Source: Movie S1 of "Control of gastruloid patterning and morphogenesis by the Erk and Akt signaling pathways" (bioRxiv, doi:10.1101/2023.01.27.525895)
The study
The authors grow gastruloids, 3D aggregates started from 200 mouse embryonic stem cells each, and study how the Erk and Akt signalling pathways relate to their growth, patterning and shape. The Wnt agonist CHIR99021 is given from 48 to 72 h after seeding.

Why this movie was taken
It is part of the basic description of gastruloid shape and tissue movement, with no inhibitor or activator of Erk or Akt mentioned. Cells are E14TG2a carrying a Brachyury-GFP reporter, but the movie is transmitted light only (DIC, 20x air objective), so no marker is shown. Gastruloids were embedded in 50% Matrigel / 50% N2B27 at 95 h and filmed at 37°C, 5% CO2, from 96 to 104 h after seeding, one image every 2 min (241 frames). The printed clock runs from 00:00 to 08:00 (h:min). Scale bar 100 µm. Two gastruloids are seen side by side; the paper does not say how they differ, and they are probably two examples of the same condition. The posterior is towards the bottom, as confirmed by GFP imaging at the end.

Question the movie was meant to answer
How, if at all, do the outline and tissue of a gastruloid change over this period, and where?

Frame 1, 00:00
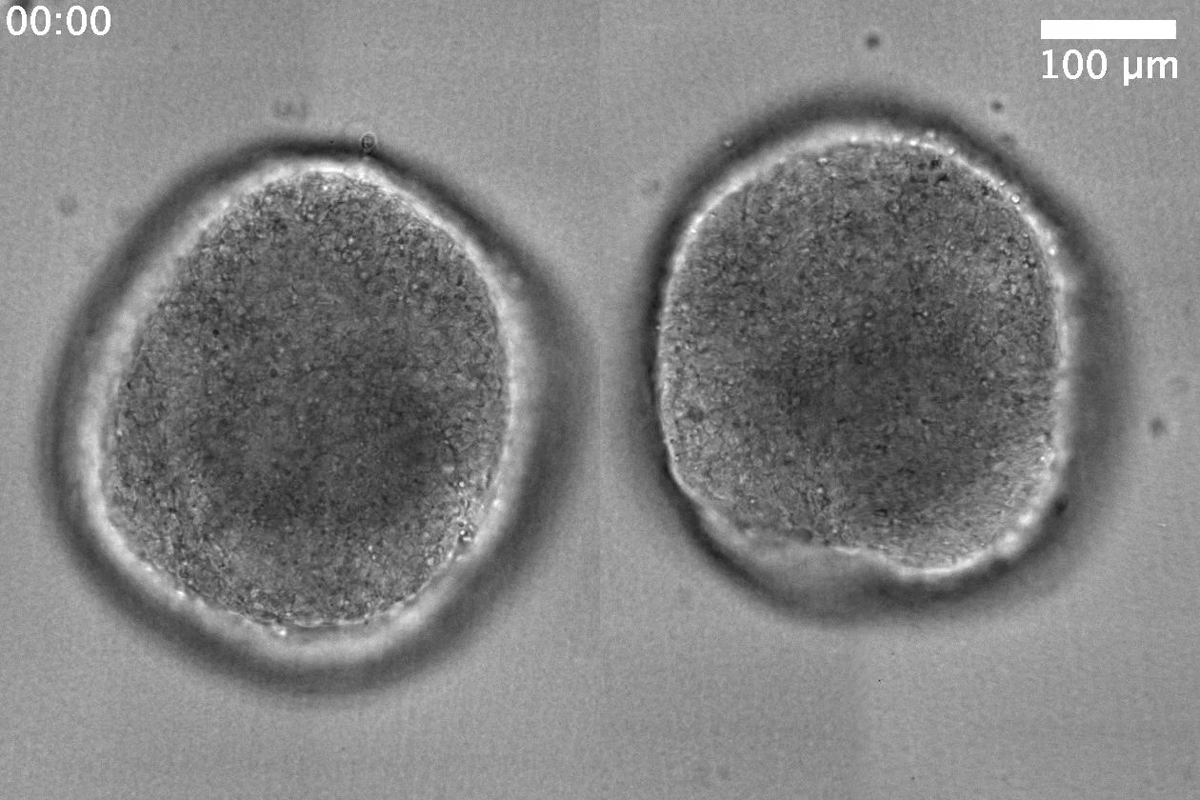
Each gastruloid is a solid ball of several thousand cells grown from about 200 mouse embryonic stem cells, which models the embryo's trunk and tail without extraembryonic tissue. In other gastruloid work, the CHIR pulse activates Wnt signalling throughout the aggregate, yet Brachyury then resolves to one pole. That pole becomes a posterior, tailbud-like region of mesodermal and neuromesodermal progenitors, and the aggregate usually extends along this axis through cell rearrangement, directed movement and growth. Erk and Akt, downstream of FGF and other growth factors, are candidate regulators of these processes. This untreated movie asks where tissue moves and shape changes; Brachyury itself is not visible here.

At 96 h both gastruloids are compact and barely elongated, roughly 305–335 µm wide (the left one being the wider, with its blurred rim) and 335–345 µm long, so any anterior-posterior polarity has hardly been translated into shape. Their cells are tightly packed, giving a fine-grained texture and a mostly smooth, continuous margin, which suggests strong cohesion; the darker core mainly reflects tissue thickness. The left gastruloid is a smooth ovoid, with a few rounded cells at its posterior flank that may be loosening or dying. The right one already has a shallow posterior indentation with out-of-focus material beside it, possibly an early bulge or simply an uneven surface. A single frame cannot show whether either tissue is moving.

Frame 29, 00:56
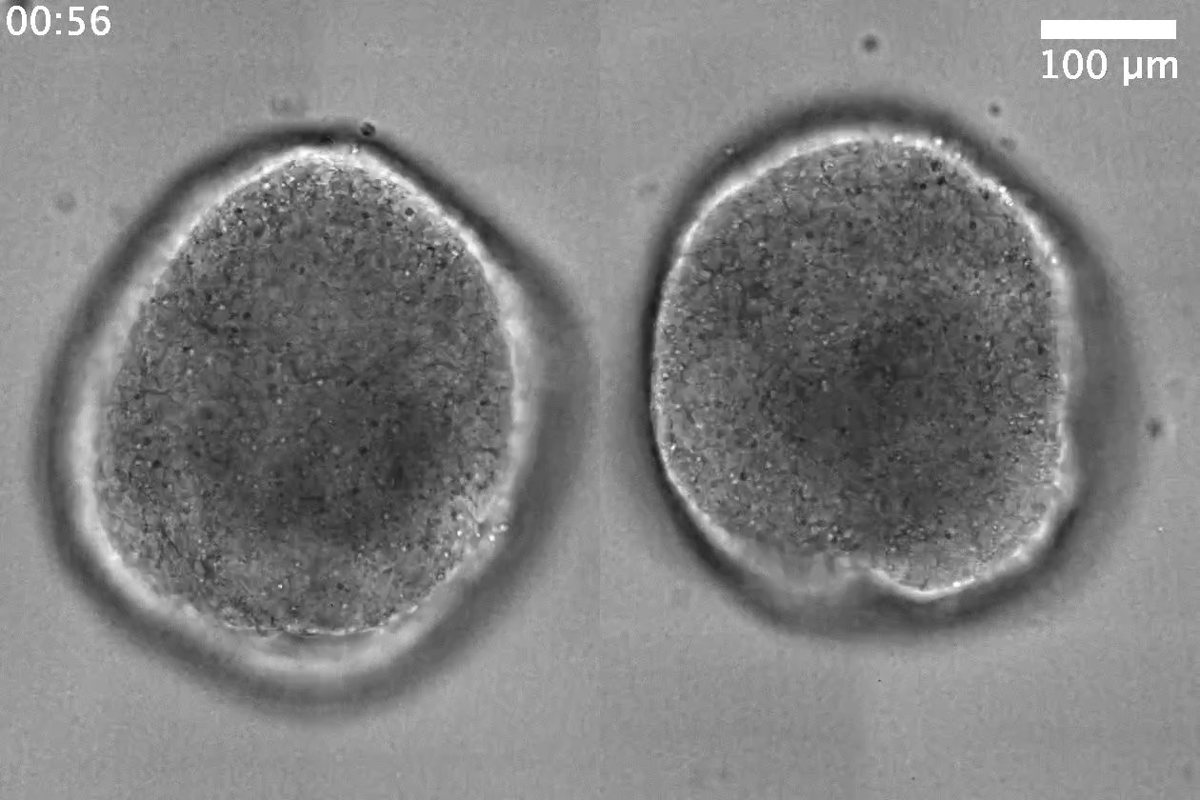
Both gastruloids are already flowing inside, and the right one turns this flow into a posterior lobe. Its core moves posteriorly as one coherent stream, at about 11 µm/h in mid-body and 15 µm/h at the lobe's base, while tissue near the anterior margin creeps at about 3 µm/h. The lobe advances roughly 13–15 µm, the cleft beside it sharpens and a faint dent appears on the adjacent flank, favouring a real early bulge over a merely uneven surface. The tissue beside the cleft remains out of focus.

If these cells double in about 10–12 h, as mouse stem cells often do, uniform growth would add only a few micrometres per diameter in this time. Collective movement of body tissue into the lobe is therefore a better explanation than division at the tip, although slow rolling of the aggregate could add to the apparent stream, and single cells are not resolved.

The left gastruloid flows in two directions. Posterior core tissue moves posteriorly and anterior tissue anteriorly, each at about 10 µm/h, away from a nearly still middle. It lengthens by perhaps 15 µm, its anterior end tapers slightly, and no posterior lobe has formed. Its few rounded flank cells persist at the margin. Both margins stay continuous, showing that the tissue deforms while remaining cohesive.

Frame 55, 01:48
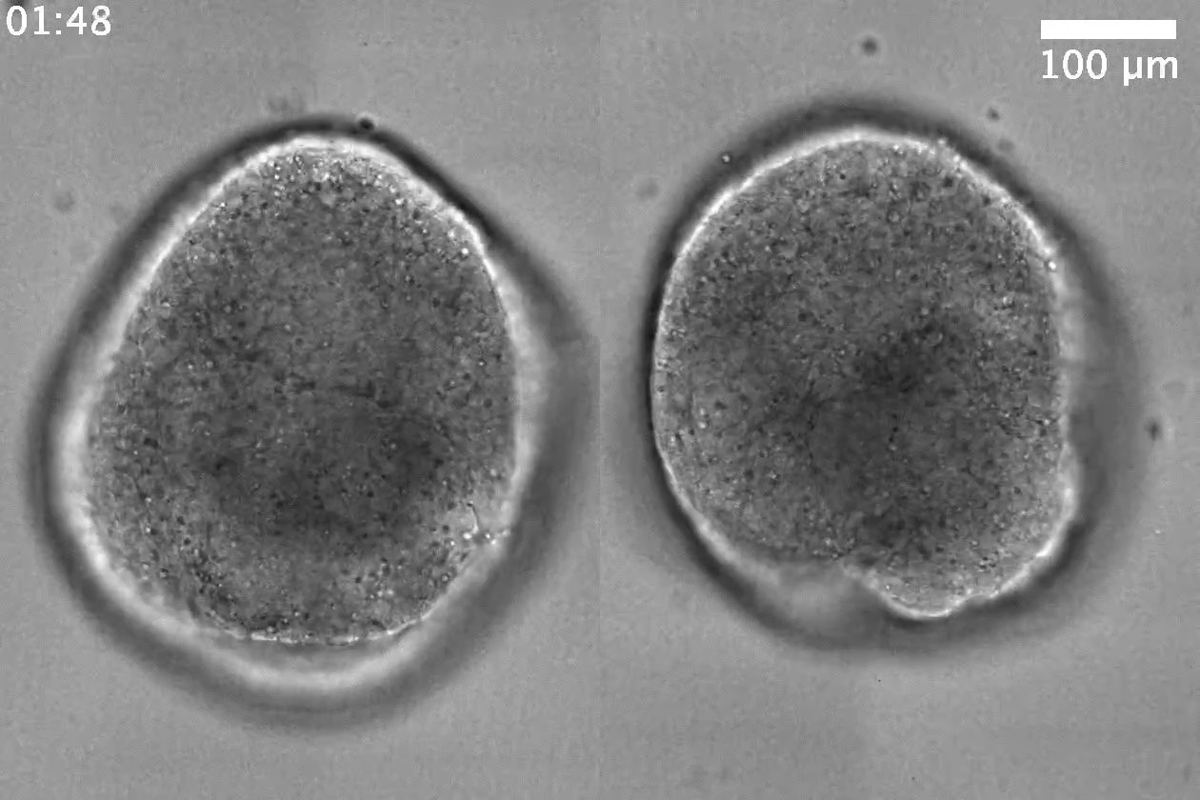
The right gastruloid keeps streaming into its posterior lobe. Core tissue moves posteriorly at about 10–12 µm/h, the lobe itself at about 16 µm/h, and the tip gains another 15 µm or so, the fastest advance so far, while the anterior margin and the width of the main body hardly change. The lobe now stands out between the deeper posterior cleft and a clearer dent on the flank, and dense tissue reaches further into it. Motion through the whole core, not just at the rim, shows that the lobe is fed from the body; proliferation behind or within it could still contribute. Its smooth, rounded tip suggests that cells move as a cohesive mass under surface tension, not as individual migrants. The blurred tissue beside the cleft also reaches further posteriorly, so it may be a second bulge at another depth.

The left gastruloid lengthens by roughly 10–15 µm, divided between both ends, and widens by a similar amount posteriorly, becoming more pear-shaped. Its interior still flows both ways from a nearly still middle. A small notch forms beside its rounded flank cells, with a short curved edge just inside it, possibly an early fold or local cell loss, but no lobe has formed.

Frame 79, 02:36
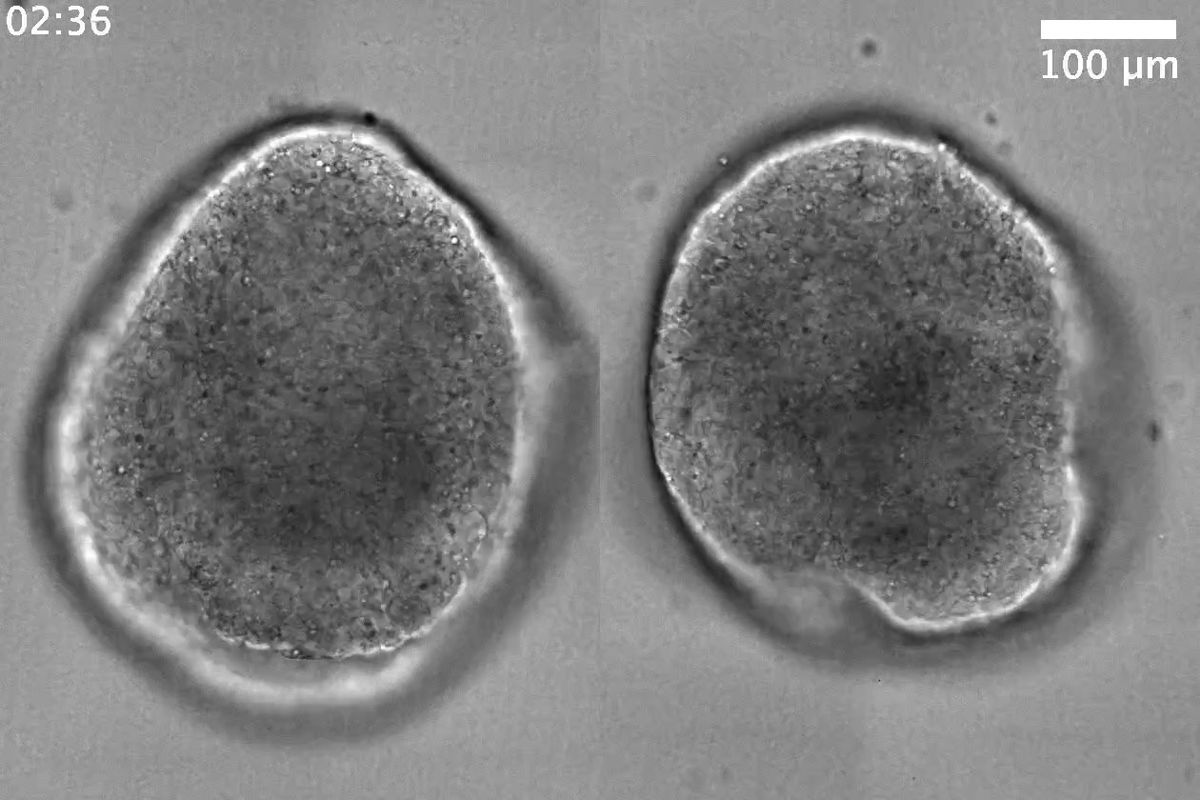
The right gastruloid's posterior lobe is now broadening as well as extending. Its tip advances only about 10 µm, somewhat less than in the previous interval, while the shoulder between tip and flank fills out, turning a narrow, slightly uneven tip into a broad, smooth dome. Core tissue still streams in at about 13 µm/h, slightly faster than the tip advances, so incoming tissue has to spread sideways or out of the focal plane, and cohesion and surface tension probably round off the margin. The anterior margin stays put and the cleft and flank dent persist, so remodelling remains posterior. The blurred tissue beside the cleft advances only slightly, giving little further support for a second growing bulge.

The left gastruloid lengthens by roughly 15–20 µm, more posteriorly than anteriorly, and its anterior tapers further. Its posterior core speeds up to about 14 µm/h. The flank notch softens at the outer margin and the bright cells there become less distinct, but the short edge inside it lengthens into a smooth arc of about 40 µm that bounds the posterior tissue. This favours a fold or shoulder taking shape over a defect closing up, although a view into a slightly different depth could also expose it.

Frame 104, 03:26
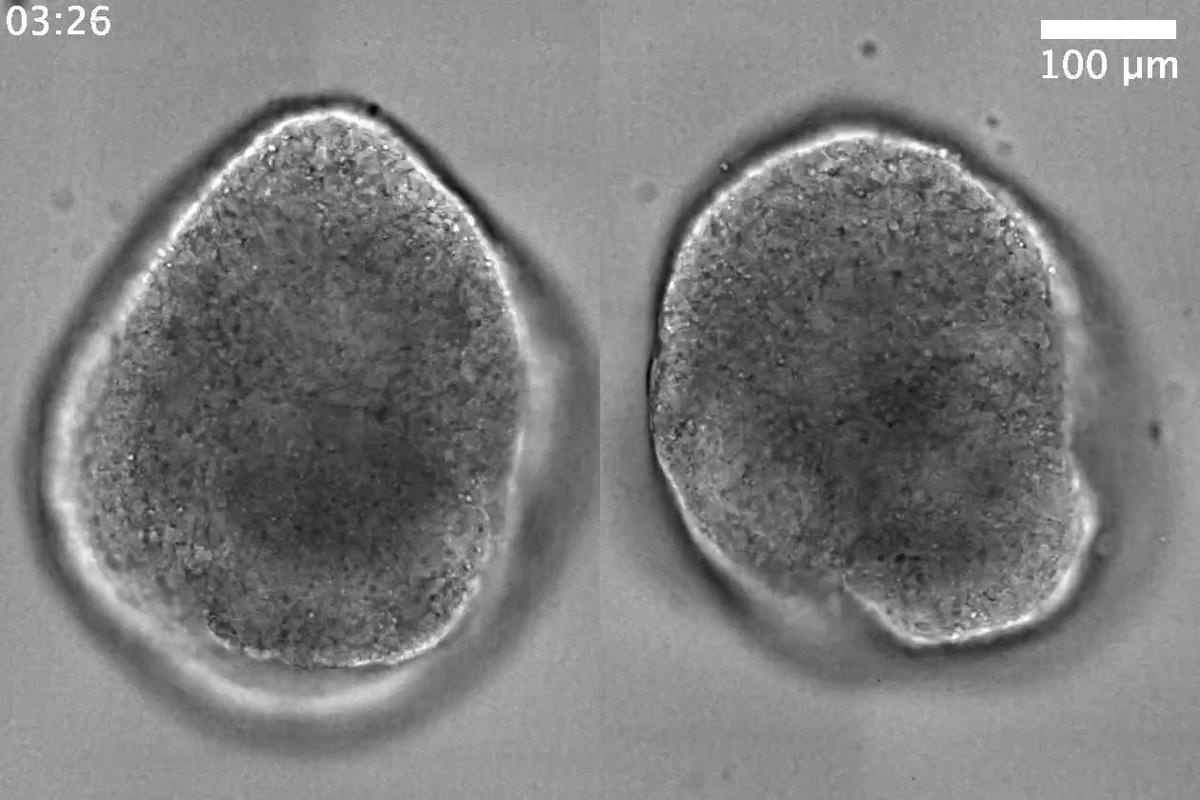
The right gastruloid's lobe keeps extending, but its growth is now also directed sideways. Its tip advances by only about 10 µm, while after roughly 03:00 its flank swells outward by a similar distance and forms a blunt corner beneath a sharper dent. The stream at the lobe's base runs obliquely toward that flank, so the swelling probably follows the direction of tissue supply; local cortical tension or uneven resistance from the Matrigel could add to it. The smooth dome has become more angular, so surface tension is not simply rounding the lobe. Flow in mid-body slows to about 7 µm/h and the anterior margin remains fixed. The blurred tissue beside the cleft advances again by more than 10 µm, reviving the idea of a bulge at another depth.

The left gastruloid lengthens by about 15 µm, now more from its anterior, which sharpens into a cone, than from its broad posterior. It also widens by about 10 µm, so growth or flattening accompanies elongation. Its core flows obliquely toward the flank with the curved inner edge at about 13 µm/h, while tissue at the opposite flank moves anteriorly at about 7 µm/h. Such backflow at the periphery, away from the tip, was also found in other gastruloids (PMC9033300). The dense posterior core looks more distinct, probably because tissue there is thicker.

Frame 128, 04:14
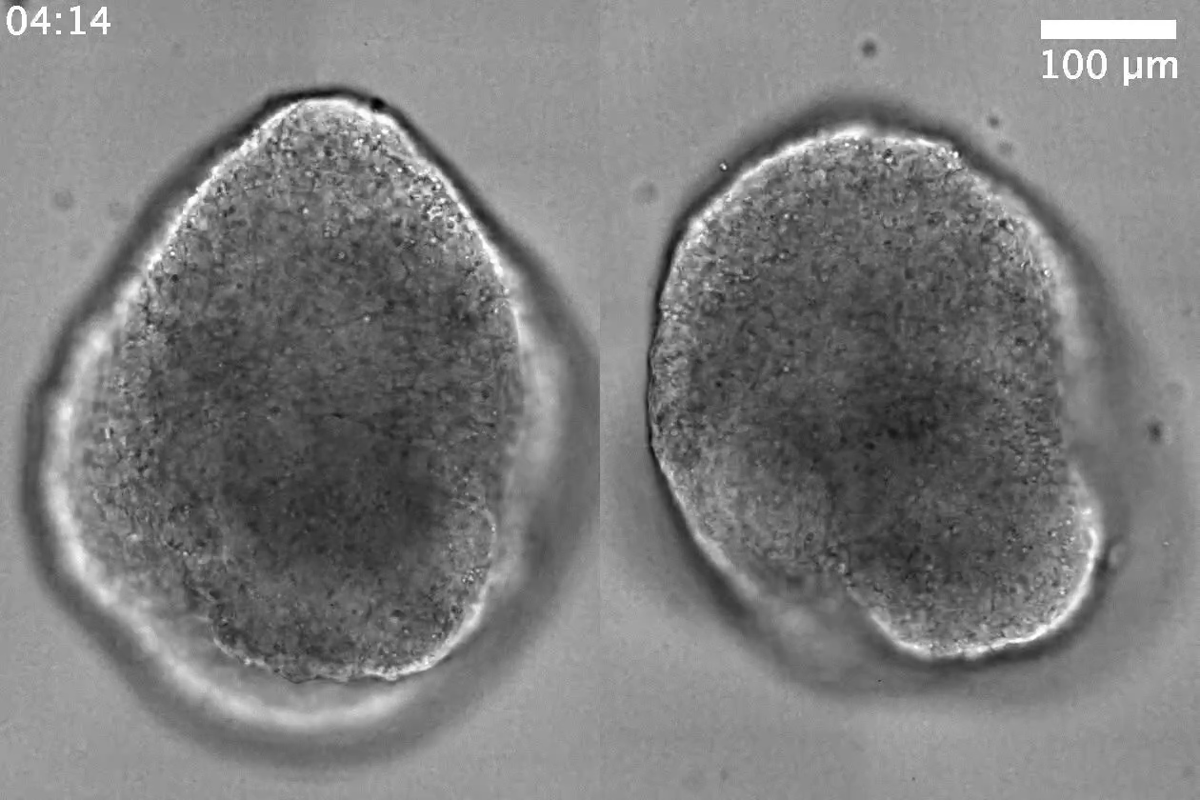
The right gastruloid's posterior lobe rounds out again while it continues to extend. Its tip advances about 10 µm, the flank bulge moves sideways very little and the blunt corner between them fills in. The stream is now shrinking toward the lobe: lobe tissue moves at about 12 µm/h and its base at 9, but mid-body at only 4. A rising speed toward the tip means that the base is being stretched along the axis. The flank anterior to the dent moves inward at about 6 µm/h, so this stretching comes with some narrowing, as expected if cells rearrange toward the axis. Cohesion and surface tension probably smooth the uneven advance. The anterior margin remains fixed.

The left gastruloid lengthens by nearly 20 µm, split about equally between both ends, and widens by roughly 10 µm more. Its core still flows obliquely at about 13 µm/h toward the flank with the curved inner edge, which has become a distinct shoulder at the margin of the sharply focused posterior tissue. An off-axis posterior lobe is probably beginning there, in the direction of the flow. Its anterior cone narrows beneath a blunt cap, with sides turning slightly concave, which suggests rearrangement along the axis as well as growth, although volume cannot be measured here.

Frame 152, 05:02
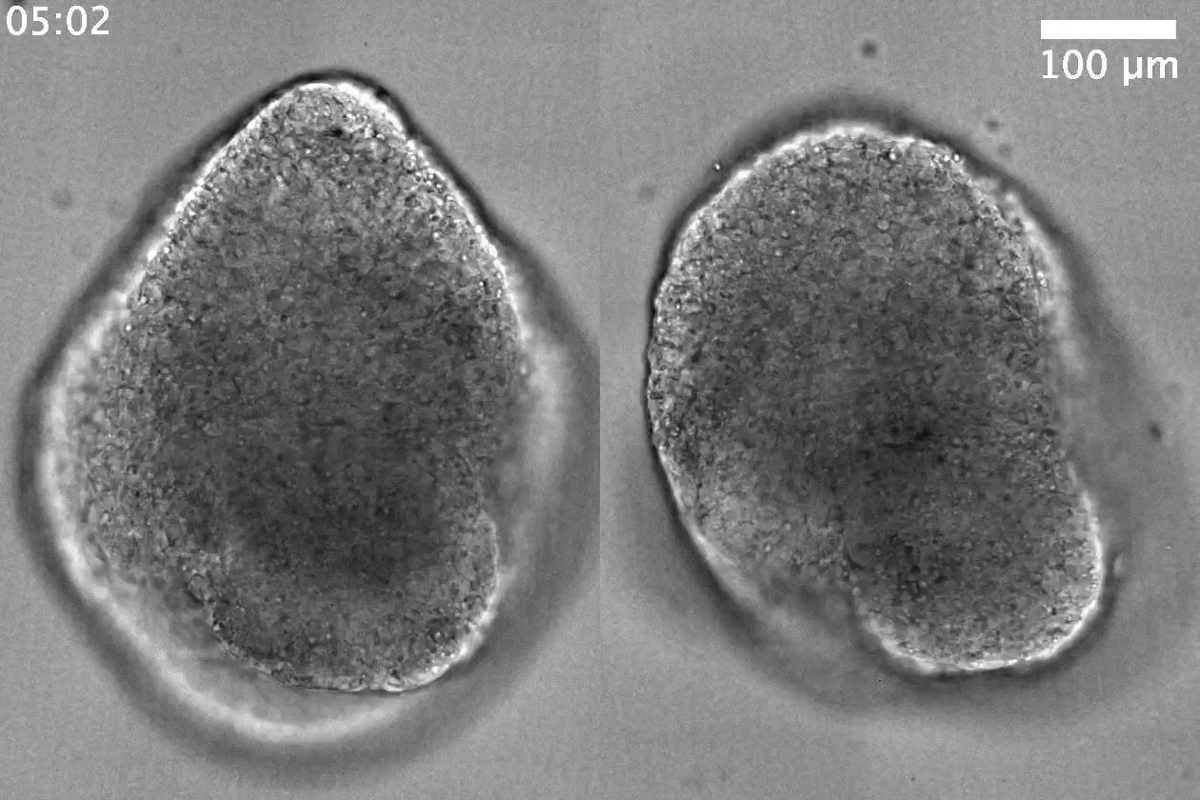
The right gastruloid's lobe keeps extending posteriorly, and its flank now streamlines. The tip gains another 10 µm or so at a steady rate, while the flank's furthest-out point slides posteriorly with almost no sideways gain. The dent above it opens from a sharp angle into a shallow slope, whereas the cleft on the opposite side stays distinct. Lobe tissue moves at about 14 µm/h and its base at about 9, so the base is drawn out behind the tip, while mid-body flow has almost ceased. On the cleft-side flank, tissue begins to move the other way, anteriorly, at about 5 µm/h. The anterior margin still holds its place.

The left gastruloid lengthens by nearly 20 µm again, with somewhat more gain at the anterior end, where tissue now moves outward at about 11 µm/h, and it widens by only about 5 µm. Its anterior cone sharpens further. The shoulder on the posterior flank becomes a clear step, setting off the sharply focused posterior tissue from blurred tissue beside it. Because the core still flows toward that side, this is probably an emerging lobe, though a slight depth shift could also expose it. Tissue at the opposite flank continues to move anteriorly.

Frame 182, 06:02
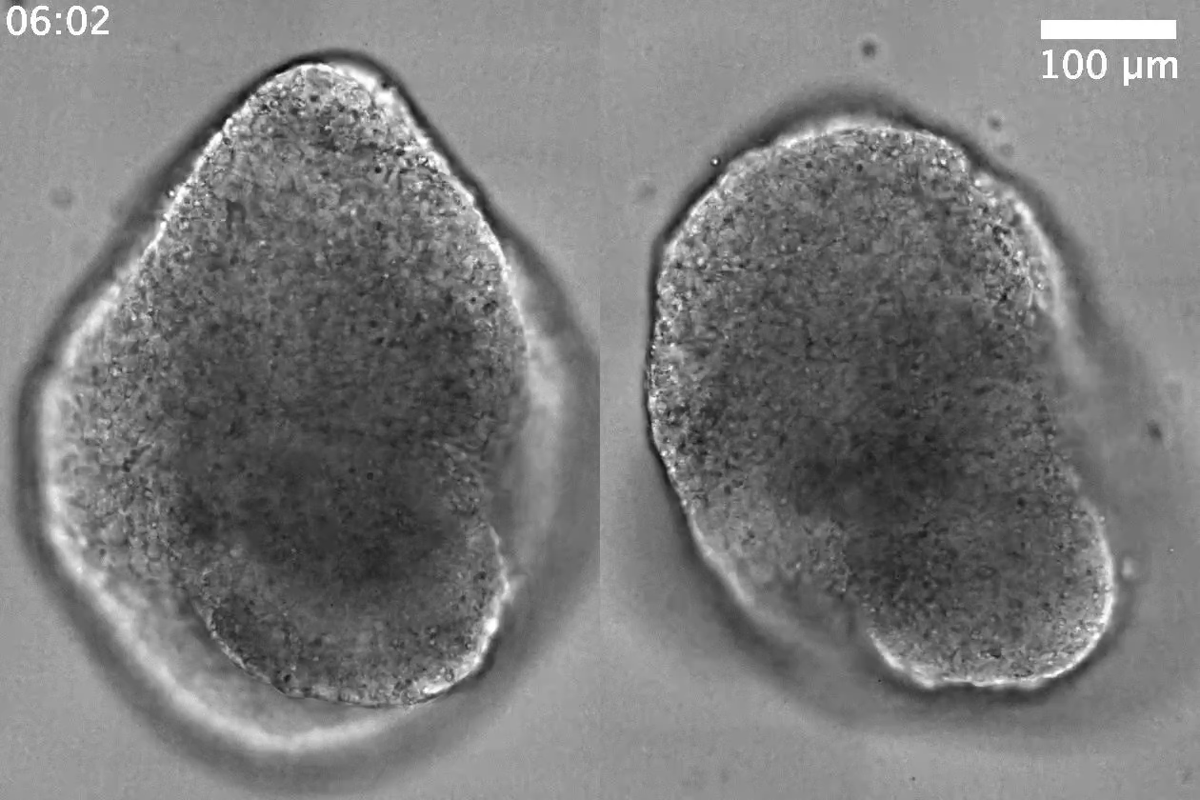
The right gastruloid's posterior lobe now advances obliquely, carrying its axis further out of line with the main body. Its tip gains roughly 10 µm posteriorly and its flank about as much sideways, both gradually. Since the cleft-side edge shifts the same way, the lobe is displaced more than it widens. Movement is now largely confined to the lobe, at about 10 µm/h, with its base at 5 and mid-body still, so the earlier stream through the whole core has ended and the lobe now extends mainly from tissue within and just behind it. Tissue on the cleft-side flank moves anteriorly at about 6 µm/h, which could pivot the lobe toward the other side; uneven Matrigel resistance could also steer it. The anterior margin still holds its place, and the tip becomes more evenly rounded.

The left gastruloid lengthens by about 25 µm, slightly more anteriorly, and its widening has stopped, so elongation now clearly outpaces any even growth. Its anterior cone ends in a broader, rounder cap, fed by tissue moving outward at about 12 µm/h. The posterior flank step persists and the tissue below it bulges slightly further, strengthening the case for a lobe shoulder, although a shift in depth remains possible.

